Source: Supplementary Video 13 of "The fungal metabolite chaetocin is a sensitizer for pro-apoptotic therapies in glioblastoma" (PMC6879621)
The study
The authors screened compounds that target chromatin modifiers in cultured human glioblastoma cells, then tested one of them, the fungal metabolite chaetocin, alone and together with agents that promote apoptosis, including the BclXL inhibitor WEHI-539.

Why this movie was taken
It is the control of a four-movie set (control, chaetocin 100 nM, WEHI-539 1 µM, both together). It shows U87MG human glioblastoma cells given neither drug; whether vehicle was added is not stated. Single panel, greyscale transmitted light, no fluorescent marker. Cells were seeded in 6-well plates and filmed on an inverted microscope with a 10x air objective at 37 °C and 5% CO2. Images were taken every 5 min for 24 h, starting right after the treatment step (288 frames). No clock or scale bar is printed in the frames. In the set, live and dead cells were counted at selected times.

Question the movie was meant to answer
How do the cells look and behave over 24 h without either drug, and how many, if any, die, as a baseline for the treated wells?

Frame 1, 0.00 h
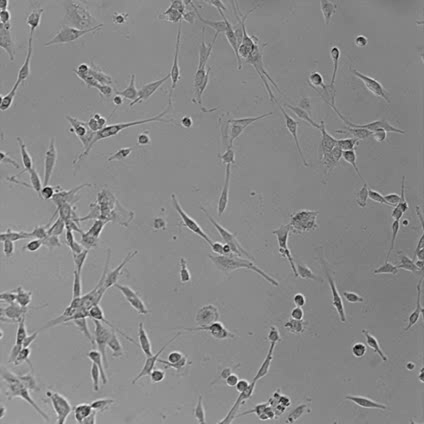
These U87MG glioblastoma cells live by gripping the dish. Integrin adhesions and actomyosin stretch each cell into a spindle with long processes that it uses to crawl and touch neighbours; to divide, the cell lets go of most of this grip and rounds up. Survival depends on BCL-2 family proteins: BclXL restrains BAX and BAK, which would otherwise permeabilise mitochondria and activate caspases. WEHI-539 removes that restraint, while chaetocin, known from other work to inhibit histone methyltransferases and raise oxidative stress, could shift the same balance. Here neither drug is present, so the movie measures ordinary shape change, movement, division and spontaneous death.

At the start, the culture is sparse and mostly well attached. Many cells are bipolar or tapered, some are broad and granular, and others gather into knots joined by processes, as in the close-up, with ample open substrate for migration. Scattered round, compact cells, some paired, could be mitotic, newly divided, weakly attached or dying; one frame cannot separate these. Toward the lower edge, a clump of small, dark, bright-rimmed bodies could be a strongly blebbing living cell or one that is fragmenting in death. Respreading or division would mark round cells as living; sustained blebbing and failure to reattach would suggest death.

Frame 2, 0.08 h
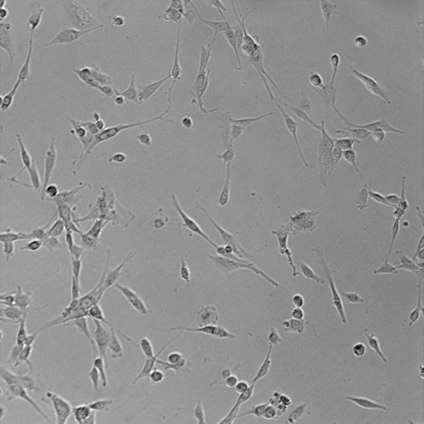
Over these first five minutes the cells adjust their grip without changing the overall layout: the knots, long bipolar cells and connecting processes persist, while individual cells switch between spread and contracted shapes. Beside the broad, flat cell just below the centre, a bulging cell has flattened into a spindle with its long tail kept, so a rounded body here can belong to a live cell that respreads. Below and to the left of it, within the close-up, a tapered cell has lost its pointed upper end and become blunt and oval, and another isolated cell in the upper left has drawn in its angular tips. Actomyosin contraction with local adhesion release would produce such retraction, and actin-driven protrusion the respreading; recent handling may add to both.

A small round body at the lower right has gone from its place, probably a loose cell or debris drifting away. The clump of dark bodies near the lower edge remains. No completed division or clear new death is visible.

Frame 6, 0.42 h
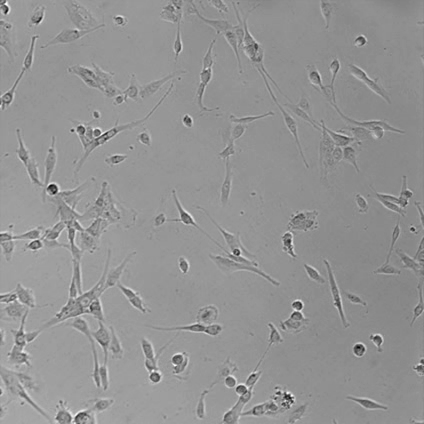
The attached cells are remodelling their grip, mostly by pulling processes in, with some extending new ones. Beside an already round cell at the lower right, a spindle collapses into a compact body within about five minutes and has stayed that way. This looks more like sudden loss of adhesion under actomyosin tension than gradual mitotic rounding, but its fate is open. Below the granular cell right of centre, a neighbour draws in its long, beaded process by about 0.25 h and becomes a lumpy, compact body.

In the upper left, a vertical cell lets go of its lower contact and shortens into a taper, while the long process of the bipolar cell below straightens, probably under tension between remaining anchors. Just below the centre, another cell extends its thin process away from the body as its opposite end blunts, consistent with polarised crawling.

The clump of dark bodies at the bottom keeps churning, its beads changing place from frame to frame while the cells against it stay attached and begin to flatten. Vigorous blebbing of a living cell and apoptotic blebbing would both look like this. No division is visible, and the connected knots persist.

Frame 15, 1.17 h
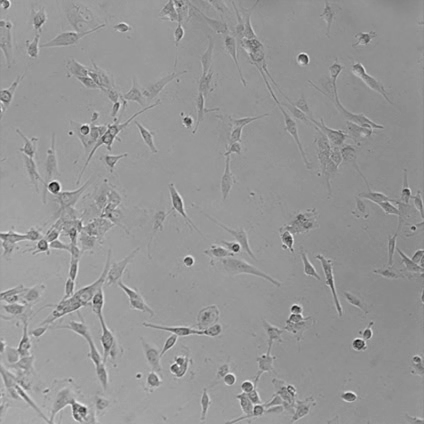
Contracted cells are regaining grip while others lose it, and one rounded cell probably divides. Below the centre, a smooth round cell nestled in a crescent-shaped neighbour breaks into lobes at 0.75 h and becomes two compact bodies by 0.92 h, still paired at 1.17 h. This fits cytokinesis, when cortical pressure often drives blebs.

Elsewhere rounding is reversible. The isolated round cell near the upper right edge flattens and puts out several processes, and the small cell beside the tapered one at mid-height spreads and grows a long thin tail. The spindle that collapsed earlier at lower right extends processes again by 0.92 h, so it is alive. An oval cell near the centre rounds up between 0.92 and 1.00 h, and the lower-right spindle becomes compact by 1.17 h; either could be entering mitosis or just detaching. At upper right of centre, a stalked cell lets go of its contact between 0.92 and 1.00 h and becomes an isolated sphere.

The clump at the bottom loses its dark, bright-rimmed bodies by about 0.84–1.17 h, leaving flattened, lumpy attached material, so it was probably a strongly blebbing cell that respread, although loose fragments may have drifted off. In the left knots, the vertical bridge narrows into spindle-like segments, probably under actomyosin tension.

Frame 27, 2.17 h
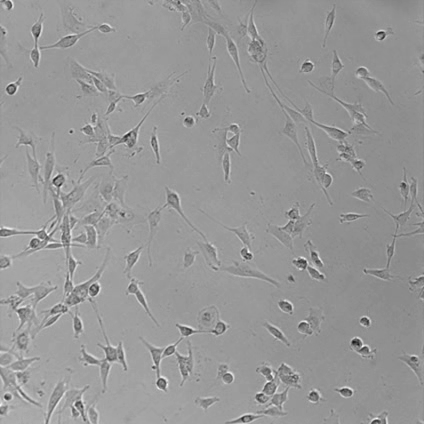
The cells keep cycling between grip and release, and several retractions are abrupt, as expected when adhesions fail under actomyosin tension. Below centre, the long bipolar cell keeps its process until about 1.51 h, is compact by 1.67 h, then starts to elongate again. The rod-like cell at lower right collapses only between 2.01 and 2.17 h.

The two bodies from the probable division below centre flatten by 1.51–1.67 h and merge in outline with their crescent-shaped neighbour, as daughters regaining adhesion would. By contrast, the round cell just below centre, probably the one that rounded at about 1.00 h, flattens by 1.84 h as a single cell, which favours temporary detachment over mitosis. A lumpy, bright-rimmed body at lower left also spreads into narrow spindles, so this appearance alone does not mark death.

In the close-up, a chain below the knot parts by about 2.01 h. The neighbouring cell rounds against the thick bundle while keeping a thin tether to the cells below. Right of centre, the granular body I called one cell resolves into several angular or spindle-shaped bodies, so it was probably a clump. No new division or clear death is visible.

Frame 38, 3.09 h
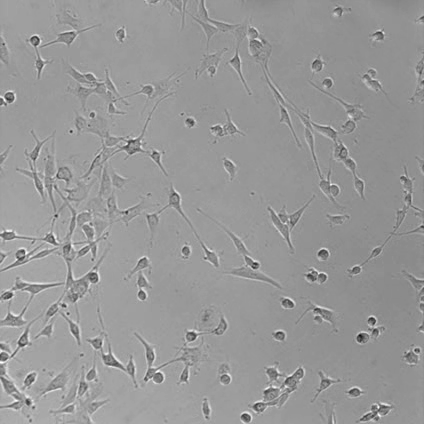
Most cells are still renewing their grip: clusters open into separate, spread cells while others abruptly let go. The angular cluster right of centre extends into cells with long, pointed processes by 2.93 h, and the lumpy clump above it unfolds into a chain of spindles, supporting its identity as living, contracted cells. Below the centre, the joined body that held the recently divided pair opens by about 2.59 h into roughly three parts, a broad ruffled sheet and two narrower cells. That is what two daughters and their crescent-shaped neighbour would give, and it strengthens the division.

In the close-up, the long pair stretches into a dumbbell until 2.76 h, then collapses by 2.93 h with its lower body round. Such rapid recoil suggests adhesion failure under actomyosin tension. Two other cells, one at the foot of the branched group nearby and one near the centre, round up by about 2.51 h and remain round. Right of centre, the collapsed rod and its neighbours settle by 2.43 h into three round cells, two of them touching. Any of these may be mitotic, but none has divided. The cell against the thick bundle also stays round.

I see no new division or clear death.

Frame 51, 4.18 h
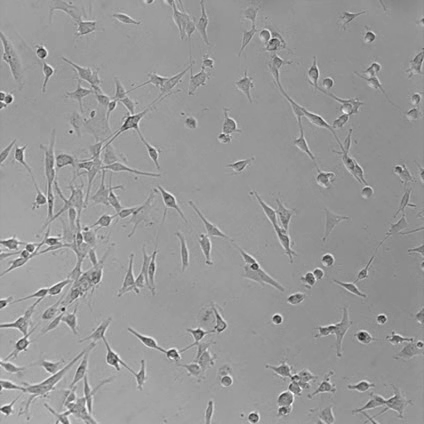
Cells are now travelling as well as cycling their grip. In the close-up, a tapered cell extends a long process downward by 3.68 h, then its body slides along it by 4.18 h, leaving a thin tail to the cells above. The leading tip probably anchors while actomyosin pulls the body and nucleus forward; in U87 cells in other work, coupled movement of nucleus and cell depends on myosin II (PMC3972233). The compact trio it joins has opened into pointed spindles, including the round lowest body, so those cells were alive.

An isolated cell above the centre rounds by 3.68 h and respreads by 4.01 h along a new axis, still single: detachment, not division. The small round cell below the centre also becomes a spindle.

Against the left bundles, a round cell gives way to a row of blebs at 3.26 h, then two adjacent compact bodies that persist. This is a possible division, though a contracted neighbour could look the same. At lower right, one cluster rounds up while another spreads. No clear death is visible.

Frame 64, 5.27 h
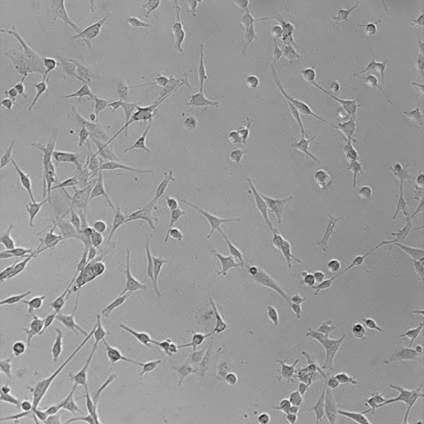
The cells still alternate between grip and release, but one rounding now ends in a convincing division. Near the close-up's upper right corner, a spindle still stretched at 4.18 h is round by 4.35 h, then becomes two touching bodies between 4.68 and 4.77 h; by 5.10 h the lower one tapers and grips the dish. Roughly half an hour of smooth rounding followed by an abrupt split fits mitosis and cytokinesis. The spindle just below, which also rounds by 4.93 h, stays separate throughout, so it does not explain the pair.

Beside the left bundle, a tapered cell becomes large, smooth and round by 4.68–4.93 h, a possible mitosis. The granular clump nearby contracts abruptly into a bright-rimmed body after 5.10 h, probably losing shared adhesion under actomyosin tension. The round cell joining two processes breaks into several lobes at 4.93 h; division, blebbing or early death are all possible.

The compact pair I flagged as a possible division has elongated into living spindles, leaving its origin unresolved. No death is clear.

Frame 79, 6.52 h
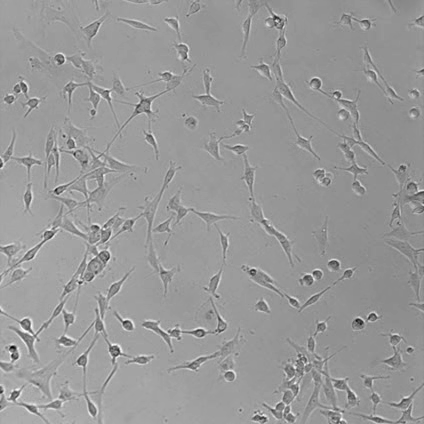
Several cells divide within about an hour. Beside the left bundle, the smooth round cell I flagged as possibly mitotic becomes two similar round bodies by 5.44 h; they stay together until about 5.85 h, then flatten and elongate from 6.02–6.10 h, as expected when daughters complete cytokinesis and rebuild their adhesions. In the upper right, another smooth round cell erupts in blebs at 5.60 h and is a round pair by 5.77 h.

Two more probable divisions begin with blebbing. At lower left, a round cell blebs by 6.02–6.10 h and ends as two compact, partly dark bodies; at the lower edge, a smooth round cell becomes a string of beads by 6.19–6.27 h. Abnormal cytokinesis or apoptosis is possible for both, and respreading would decide.

The large round cell right of centre, which had carried a paler neighbour since before 5 h, blebs at 6.36–6.44 h and leaves three adjoining bodies. Ordinary division beside that neighbour explains this more simply than a three-way split. The lobed body between two processes opens into attached spindles by 6.10–6.36 h, so early death is now unlikely. A nearby spindle rounds by 5.52 h and respreads as one cell by 6.10 h, another reversible detachment. No death is certain.

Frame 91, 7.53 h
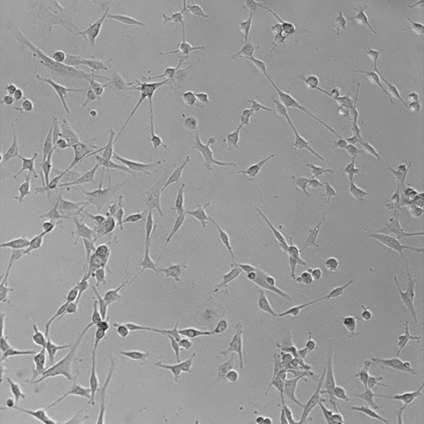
The cells are completing rounded episodes by regripping the dish, which settles one suspected death as survival and confirms divisions. The blebbing pair at lower left flattens by 6.86 h and tapers into attached cells by about 7.02 h, making apoptosis unlikely; rough cytokinesis followed by respreading now fits better. The upper-right pair also lengthens and attaches by about 7.19 h. The triplet right of centre opens into small attached cells by about 7.19 h, which fits two daughters and the neighbour that was there before the split.

At the branch point in the close-up, a cell abruptly rounds into a dark, granular body by 6.69 h, then becomes lumpy and stays pressed against the chain. It may be dividing, contracted or dying. At the lower edge, the bead string draws together into two dark, smooth bodies by about 6.86–7.28 h; a completed cytokinesis is likely, but they have not respread.

Nearby, a star-shaped cell re-extends and makes a thin bridge to a tapered neighbour by about 7.19 h, while two spindles above centre round up only after 7.36 h. No death is certain.

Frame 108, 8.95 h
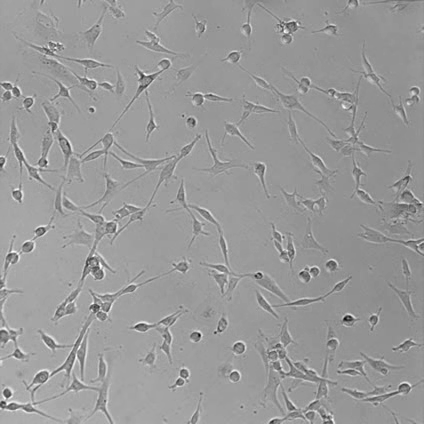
The cells are still remaking their contacts, but two places now look more like possible death. In the upper left, a round cell on the broad, flat cell stays smooth until 8.70 h, then breaks into a cluster of bright blebs by 8.86–8.95 h. Caspase-driven blebbing would look like this, but so would rough cytokinesis, and earlier blebbers survived. The dark body at the close-up's branch point has stayed lumpy and compact since 6.69 h without respreading, which makes death likelier there, though not certain.

Around it, a spindle extends to the branch by about 8.03 h, then lets go and retracts by 8.70 h. The thin strand to the cell below also parts, probably as adhesions yield to actomyosin tension.

Below the centre, two cells round up by about 8.0 h and are still smooth and round at 8.95 h, possible mitoses. The two dark bodies at the lower edge slide out of view before either respreads. No new division is certain.

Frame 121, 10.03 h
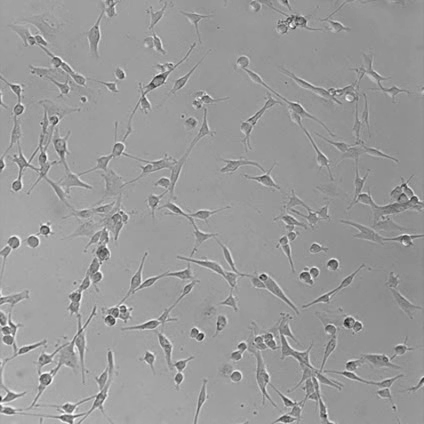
A burst of cells completes mitosis, and blebbing accompanies the process. Below the centre, one round cell elongates by 9.53 h, blebs at 9.70 h and becomes two compact bodies by 9.87 h; the round cell to its lower right is a bleb cluster by 9.37 h and a pair by 9.70 h. Above the centre, a round cell perched on a dark spindle becomes two bodies at 9.95 h, and another nearby erupts in blebs at 9.95–10.03 h. These sequences fit anaphase and cytokinesis, when cortical actomyosin pressure commonly drives blebs. The two cells below centre had been round for about 1.5 h; in untreated U251 glioblastoma cells, rounding to chromosome segregation averages about 50 min (PMC8306299).

The blebbing cluster I suspected of dying in the upper left is replaced by two compact, attached cells in a chain, making rough cytokinesis likelier than apoptosis.

In the close-up, the thick bundle's tip has separated from the branch point by 9.28 h. The dark body there stays compact, so death remains possible, while its neighbours round and bleb, then extend short processes by 9.87–10.03 h, so they are probably alive. The chain above breaks up into beadlike cells, probably as contraction shortens them. No death is certain.

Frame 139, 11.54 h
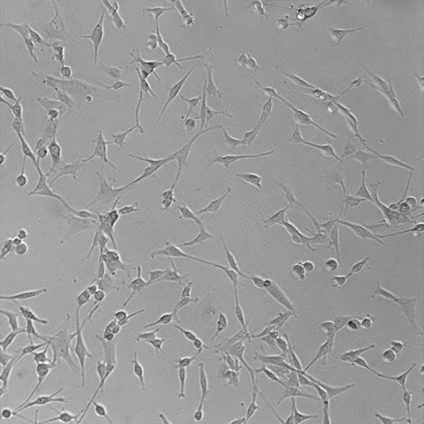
Daughters of the recent burst regrip the dish. Above the centre, the cell that blebbed at 10.03 h is two round bodies by 10.20–10.29 h, which put out processes by about 11.1 h. Below the centre, one pair flattens by 10.37 h and the other lengthens into spindles by about 11.04 h. Further right, the smooth round cell at the tip of a long neighbouring process stays single to 10.54 h, is a pair by 10.70–11.04 h, then starts to taper by 11.54 h. All fit cytokinesis followed by rebuilt adhesions.

In the close-up, the rounded cells at the left edge open into attached spindles by about 11.04 h, showing they were alive. Among the three round cells above them, the upper one gives way to two smaller bodies by 11.37–11.54 h: division or fragmentation remains possible. The bundle's tip contacts the chain again by 10.29 h and keeps a thin link, while parts of the chain flatten.

One cell leaves the branch-point cluster as a spindle by 10.79 h, but the dark body stays compact. The dark cell at the lower right, compact since the movie began, also fails to spread. Both remain suspect; no death is certain.

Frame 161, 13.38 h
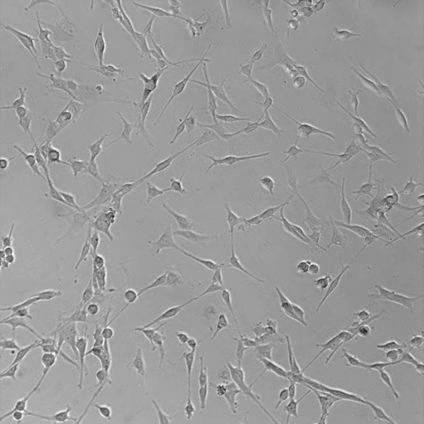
Cells are continuing to enter and leave division, and the star-shaped cell in the close-up shows a gradual route into rounding. It draws in its broad body by 11.87–12.13 h, is smooth and round by 12.46 h, and stays so while keeping a long thin tail. This fits mitotic rounding, in which adhesions disassemble, cortical actomyosin stiffens and retraction fibres remain. It has not divided.

At the close-up's left edge, a round cell erupts in blebs at 12.46 h and is replaced by two smooth bodies by 12.79 h, favouring cytokinesis over apoptosis. The cell above extends a process, so it is alive. Above and right of centre, the suspected daughters are now spread, strengthening that division.

The branch-point body stays dark and lumpy, and at lower right a dark body stays compact. Below centre, another cell blebs by 12.46 h and is still dark and lumpy. Death remains possible in all three, but none is certain.

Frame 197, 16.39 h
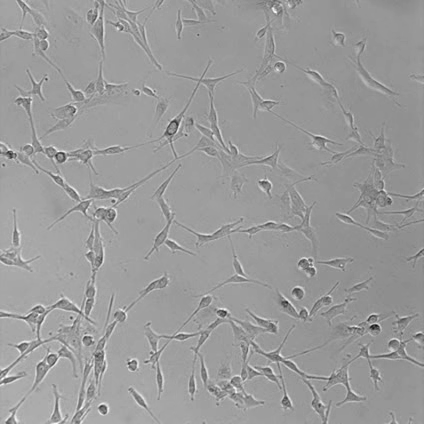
The cells continue to divide and regain grip. In the close-up, a round cell on the vertical chain blebs at 13.88 h, becomes a pair by 14.38 h and joins the chain as tapered bodies by 15.39 h, fitting cytokinesis with daughters rebuilding adhesions. An isolated spread cell follows: round from 13.88 to 15.05 h, a bleb cluster at 15.22–15.39 h, a compact pair at 15.89 h, not yet respread. The left-edge bodies spread by 14.89 h, strengthening that division.

Two round cells are stalled. The tethered one, the former star-shaped cell, is still undivided after about four hours, and a smaller one in the lower-left mass has stayed round since about 11.2 h; mitotic delay or non-mitotic rounding is now likelier than ordinary mitosis. The branch-point body remains as a dark, granular patch at the upper end of an attached, elongated stalk cell from about 13.7 h, so it may be part of a contracted living cell or a remnant the stalk cell holds or has engulfed. The lower-right dark body stays compact, so death remains possible but uncertain.

Above the close-up, a dark-bodied spindle migrates toward the centre, while cells near the centre link end to end into a long strand by 14.89–15.89 h, probably guided by contact and tension.

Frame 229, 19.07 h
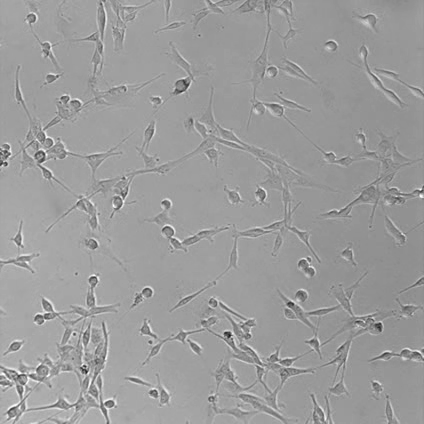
Two cells now look like spontaneous deaths, while a stalled one survives. In the lower-left mass, the cell that had been round since about 11.2 h fragments within five minutes at 17.39 h and darkens into a beaded, compact body that has not recovered by 19.07 h. Below the centre, the small cell beside the faint, flat one has turned dark and contracted since 16.4 h and is a dense, beaded ball from about 17.5 h. Caspase-cleaved ROCK1 drives such contraction and blebbing elsewhere (PMC8087448). At the field's left edge a dark clump also becomes grape-like, but it moves in and out of view.

The tethered round cell blebs from 17.64 to 17.98 h after about five hours, returns as one smooth sphere by 18.15 h and starts flattening by 19.07 h. This fits mitotic exit without division, although a daughter hidden by neighbours is possible. The compact isolated pair respreads by 16.9–17.4 h, confirming that division. On the broad, flat cell, a spread cell contracts abruptly at 17.81 h, blebs at 18.15 h and stays attached beside round neighbours; reversible contraction explains this as well as cytokinesis.

The vertical chain parts by about 17.73 h, and the long link to the dark-bodied spindle breaks between 18.15 and 18.65 h, as expected when tension outlasts adhesion.

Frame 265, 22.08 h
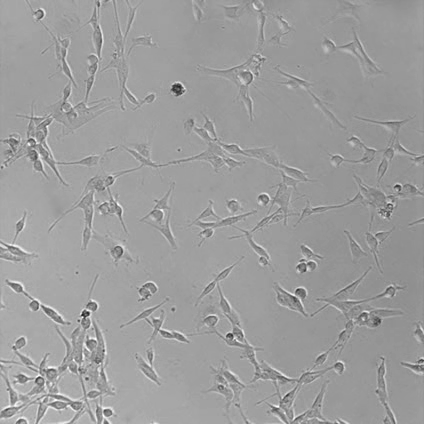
Spontaneous death now seems likely in several cells. The migrating dark-bodied spindle draws in its body while keeping a long tail to 20.66 h, has lost all attachments by 20.99 h, and remains an isolated, dark, bumpy sphere at 22.08 h. Detachment followed by blebbing fits apoptosis, in which caspases cut adhesion proteins and ROCK1. The body that fragmented in the lower-left mass shrinks by 19.40 h to about half the width it had as a round cell, then pales and breaks into small grains by 22.08 h, and the dense ball below the centre stays condensed beside its neighbours; neither respreads. These are the shrinkage and persistence that earlier, recovering blebbers lacked.

In the close-up, the middle cell at the stalk's tip becomes lumpy at 21.24 h and is a dense, dark, beaded body between two round cells by 21.57 h, a fourth candidate. A granular cluster at the right from 20.74 h could be dying or contracted. The left-edge cluster is no longer grape-like, and attached, pointed cells lie there; it recovered or left the field.

The chain cell reaches toward the round pair by 20.07 h, then its process lets go between 20.82 and 20.99 h, leaving lobed bodies beside the round cell, probably by actomyosin recoil. Most cells remain attached and motile.

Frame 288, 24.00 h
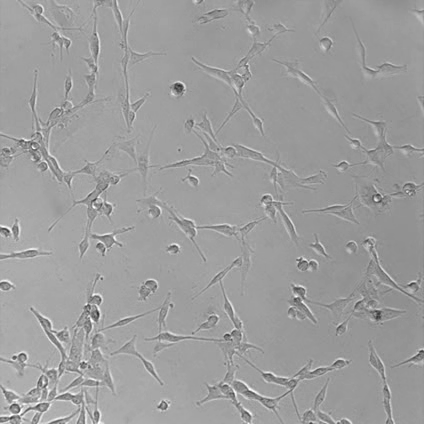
At the end of the day the culture is still mostly attached, motile cells, so spontaneous death remains infrequent, but four cells have not recovered. The former migrating spindle has been detached for three hours; it turns from bumpy to smoother, its dark core narrowing by about a sixth inside an unchanged outline with a paler margin. Late apoptosis could do this, but only a viability marker would confirm death. The dense ball below the centre stays condensed, now carried against a neighbour. The lower-left body is reduced to scattered dark grains, and the stalk's dark body remains wedged between its round neighbours, paler in the last frame. Clearance by neighbours is a guess.

The right-hand granular cluster gives way by 23.67 h to a flat cell carrying one rounded, bright-centred body, perhaps adhering or engulfed debris.

Division continues. In the close-up, the round cell between two spindles blebs at 22.41 h, while its upper partner lets go and later rounds up; two compact bodies replace it by 22.83 h, and one rests on an elongated neighbour by 23.67 h, consistent with cytokinesis and partial respreading. An isolated spindle collapses between 22.41 and 22.58 h and stays compact, while the round pair still fails to respread.

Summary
U87MG cells live by gripping the dish: adhesions hold them while actin protrusion and, presumably, actomyosin contraction stretch them, move them and pull them loose. From 0 h the attached spindles, knots and chains were remodelled continually. Cells collapsed within 5–10 minutes and respread over tens of minutes to hours, and a collapsed spindle had recovered by 0.92 h. By 3.68–4.18 h a cell was sliding along its own leading process.

Smooth rounding often led to division, usually through a brief burst of blebs. The first probable case split at 0.75–0.92 h and the first fully clear one at 4.68–4.77 h. Others came at 5.4–6.4 h, in a burst at 8.9–10.7 h, and at about 12.5, 13.9–14.4, 15.2–15.9 and 22.4–22.8 h, at least fifteen probable divisions in all. Most daughters regripped within one to two hours. Contacts kept forming and breaking, with a long strand assembled at 14.9–15.9 h. After about 17 h four cells turned into dark, condensed or beaded bodies that never respread, while most cells stayed spread and connected at 24.00 h.

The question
The movie answers partly. It clearly shows the untreated behaviour: most cells stay attached, motile and regularly dividing. It also shows that rounding and blebbing alone do not indicate death, because most blebbing cells respread or became two cells.

Death is infrequent but not exactly countable. Four cells are strong candidates because they darkened, condensed and did not recover: one that fragmented at 17.39 h, shrank to half its width and broke into grains; one below the centre, dense from about 17.5 h to the end; the spindle detached from 20.99 h; and one in the lower-left stalk from 21.57 h. None is certain without a viability marker. Other compact cells, including a dark one at lower right that stayed round from 0 to 24 h, neither fragment nor shrink. Cells also cross the field edge, so no rate can be given. This single control cannot show any drug's effect.

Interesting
First, two cells stayed round for five to six hours and met different ends. The tethered one rounded by about 12.2 h, blebbed at 17.6–18.0 h, came back as one sphere and was flattening at 19.07 h. The other, round from about 11.2 h, fragmented at 17.39 h. In untreated U251 glioblastoma cells, rounding to chromosome segregation averages about 50 min (PMC8306299), so these could be stalled mitoses, one slipping out undivided and one dying. In other cells BclXL activity influences that choice (PMC9520339), which would bear on the WEHI-539 wells. Confidence is moderate for the fates and low for mitosis. Labelled histones with a caspase dye would decide.

Second, two touching round cells right of centre, formed by about 2.4 h, can be followed to 24.00 h without division, respreading or fragmentation. They could be arrested, unable to regrip or dying slowly. A cell-cycle reporter with a viability dye would separate the options.

Third, the broad, flat cell below the centre kept its nucleus within about one rounded-cell width from 0 to 15.7 h while spreading thinner, and neighbours migrated past. It might be senescent or polyploid; this is a guess. Senescence-associated β-galactosidase staining, DNA content and EdU incorporation would test it.

